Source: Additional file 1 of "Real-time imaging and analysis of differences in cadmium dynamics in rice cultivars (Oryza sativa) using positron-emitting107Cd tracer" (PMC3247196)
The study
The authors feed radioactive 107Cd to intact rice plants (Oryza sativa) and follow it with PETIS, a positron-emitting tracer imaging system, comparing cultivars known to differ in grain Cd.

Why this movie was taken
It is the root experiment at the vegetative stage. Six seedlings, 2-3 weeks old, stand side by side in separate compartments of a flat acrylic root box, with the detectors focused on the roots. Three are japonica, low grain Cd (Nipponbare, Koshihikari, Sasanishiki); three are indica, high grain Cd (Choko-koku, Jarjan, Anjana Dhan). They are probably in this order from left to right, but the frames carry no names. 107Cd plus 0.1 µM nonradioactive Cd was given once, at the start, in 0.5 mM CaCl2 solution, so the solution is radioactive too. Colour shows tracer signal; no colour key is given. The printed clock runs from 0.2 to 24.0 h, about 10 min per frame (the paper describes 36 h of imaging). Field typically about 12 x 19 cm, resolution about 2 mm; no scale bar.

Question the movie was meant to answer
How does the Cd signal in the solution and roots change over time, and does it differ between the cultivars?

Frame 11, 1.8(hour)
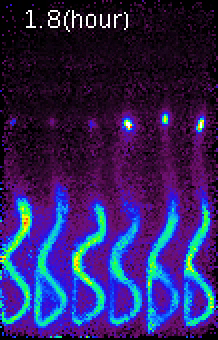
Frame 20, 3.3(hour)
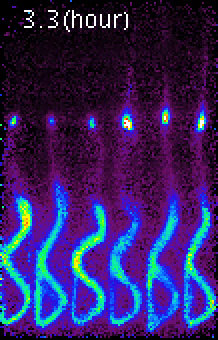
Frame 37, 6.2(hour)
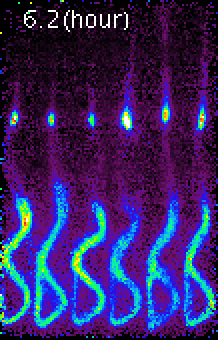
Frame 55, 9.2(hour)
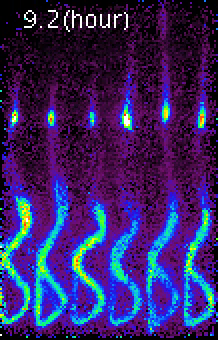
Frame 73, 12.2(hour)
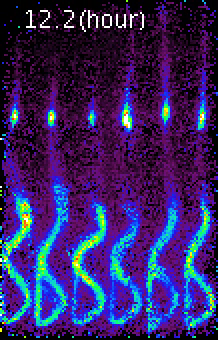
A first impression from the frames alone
All six shoot-base spots drift upward while the roots stay in place. Seen in frames: between about 1.5 h and the end, each base spot settles progressively higher. By eye the shift is about 3-4 mm if the typical field size applies. It is gradual, largest in the first 10 h or so and slower later, and similar in all six plants. The bends and lower loops of the root bundles do not shift with it. The notes treat the bases as fixed stations. Inference: Cd may first collect at the lowest node or root-stem junction, then move into higher nodes, the meristem and the growing leaf bases. Alternatively, elongating young leaves may carry labelled tissue upward. If so, later 'leaf gain' partly reflects growth or redistribution within the base rather than new xylem delivery. The near-equal shift in all plants, whatever their Cd load, is also what a slow mechanical lift of the shoots would give, so that must be excluded first.

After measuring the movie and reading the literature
Cadmium spot extends upward in rice stem base
In six of six rice seedlings the cadmium spot at the base of the shoot grows upward by several millimetres over about ten hours while its lower edge and the roots hardly move, so the cadmium pattern changes and the plant is not simply being lifted.

What is not settled comes first. No test here marks the stem or sections the base, so neither the tissue nor the route is known. One expected result also failed to repeat: the lowest part of the base clearly loses Cd in only 3 of 5 plants in the shoot movie.

The reader's observation is real. After converting colours to signal with the key in Fig. 1b, the spot centroid rises in 6 of 6 plants, by 2.6-4.4 native pixels, about 3-5 mm, between about 2 h and 20-24 h. Roots stay within 0.2 pixel and a test shift is recovered.

The edges show what kind of change it is. The upper edge climbs 4-6 pixels, the lower only 0.6-1.6. A lifted plant would move both alike; none of 11 plant records does, counting five from the shoot movie, where the upper edge climbs 6-9 pixels. A lift of about a millimetre could still be a small part. The share of signal in the upper part of the base rises in 11 of 11 records. Display effects are unlikely: unsaturated Sasanishiki shows it and it survives gamma and background changes.

So the base fills from the bottom up. Whether the bottom then empties depends on the plants. In the three indica cultivars it loses 17-55% of its peak in 6 of 6 records. In japonica it falls in 3 of 3 in the root movie but hardly at all in the two measured in the shoot movie, where saturation may hide a fall. Nor is the lost Cd shown to be what fills the top: the upper gain exceeds the lower loss in 10 of 11, so fresh supply contributes.

Growth of young leaves is the serious rival, as plants stood at 30 C in continuous light and rice leaves can lengthen 2-3 mm/h. Carried tissue should speed up, whereas the upper edge slows nearly to a stop in 11 of 11. Growth was not measured and may contribute.

The paper reports the larger story: Cd collects in the base, plateaus after 10 h, and favours young leaves. Its curves and end-point data treat the base as one unit. Passage of Zn through base and nodes to growing tissue is known. What is left as new is the order of filling inside the base, in one plant per cultivar per movie. Bases sectioned at 2, 5 and 24 h would settle it.

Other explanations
1. Mechanical lift or slip: about 4% as main cause. It predicts equal edge shifts; the upper edge moves 3.5-9 times the lower in the main movie and 7-28 times in S2, 0 of 11 equal. Leaf sheaths were taped to the board. A lift of about 1-1.5 px as a minor part is not excluded in the main movie.

2. Growth carrying labelled tissue up: about 12% as main cause; a contribution is quite possible. For: 30 C and continuous light; leaf elongation in another study of rice (IR64) 1.8-2.9 mm/h over 24 h. Against: carried tissue should speed up with distance, but the upper edge slows to 0.12 px/h or less in 11 of 11. Near the meristem tissue moves slowly, and continued supply could hold a steady profile, so this is not a clean exclusion. No growth was measured.

3. New supply alone, with no movement out of the lowest part: about 15-25% for japonica, where 2 of 5 records show almost no loss; unlikely for indica (6 of 6 lose 17-55%). It still leaves the upward shift real.

4. Display artefact: about 3% (unsaturated Sasanishiki shows it; gamma and background tests). 

5. Detector or image drift: about 1% (roots within 0.2 px).

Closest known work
Nearest opened: PMC3247196 (source): Cd goes to the shoot base, then young leaves. Left as new: the time order inside the base.
PMC4581289 (opened, passages; review by authors of the source): vegetative nodes pass Zn from xylem to phloem and on to the intercalary meristem; 107Cd accumulates at nodes on its way up. Same kind of process; no Cd timing within the base in the passages read.
PMC5437668 (opened, passages): 65Zn imaging in rice; Zn passes through the shoot base to the node. Larger scale, reproductive plants, Zn, base as one region.
PMC5920337 (opened, passages): OsHMA2/OsHMA3 in the basal region and nodes, a candidate mechanism; no imaging over time.
PMC4047016 (opened, passages): 107Cd PETIS in Anjana Dhan, whole shoot only.
PMC7826779 (opened, passages): leaf elongation rates, for the growth rival.
PMC7293223 (not opened, search opening only): unelongated nodes near the root have a stronger ability (text cut off).
Seen only as references in PMC4581289, not opened: Yamaji 2013, Yamaguchi 2012, Kobayashi 2013, Kitagishi & Obata 1979; the likeliest places for the same finding.

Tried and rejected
Rigid lift (0 of 11 records have equal edges). Saturation and colour-key artefact. Image drift. Sliding-profile fit: worse in 5 of 6, tied in Koshihikari, so not decisive. Lower 25% edge: unstable in weak plants, dropped. My earlier statement that lower rows empty in all plants: narrowed, since S2 Nipponbare (0.94) and Koshihikari (0.96) barely fall. Direct transfer from lower to upper part: not shown, since upper gain exceeds lower loss in 10 of 11. S2 Sasanishiki and S4 not measurable. Searches found no paper timing Cd inside the vegetative shoot base; closed papers could not be read.

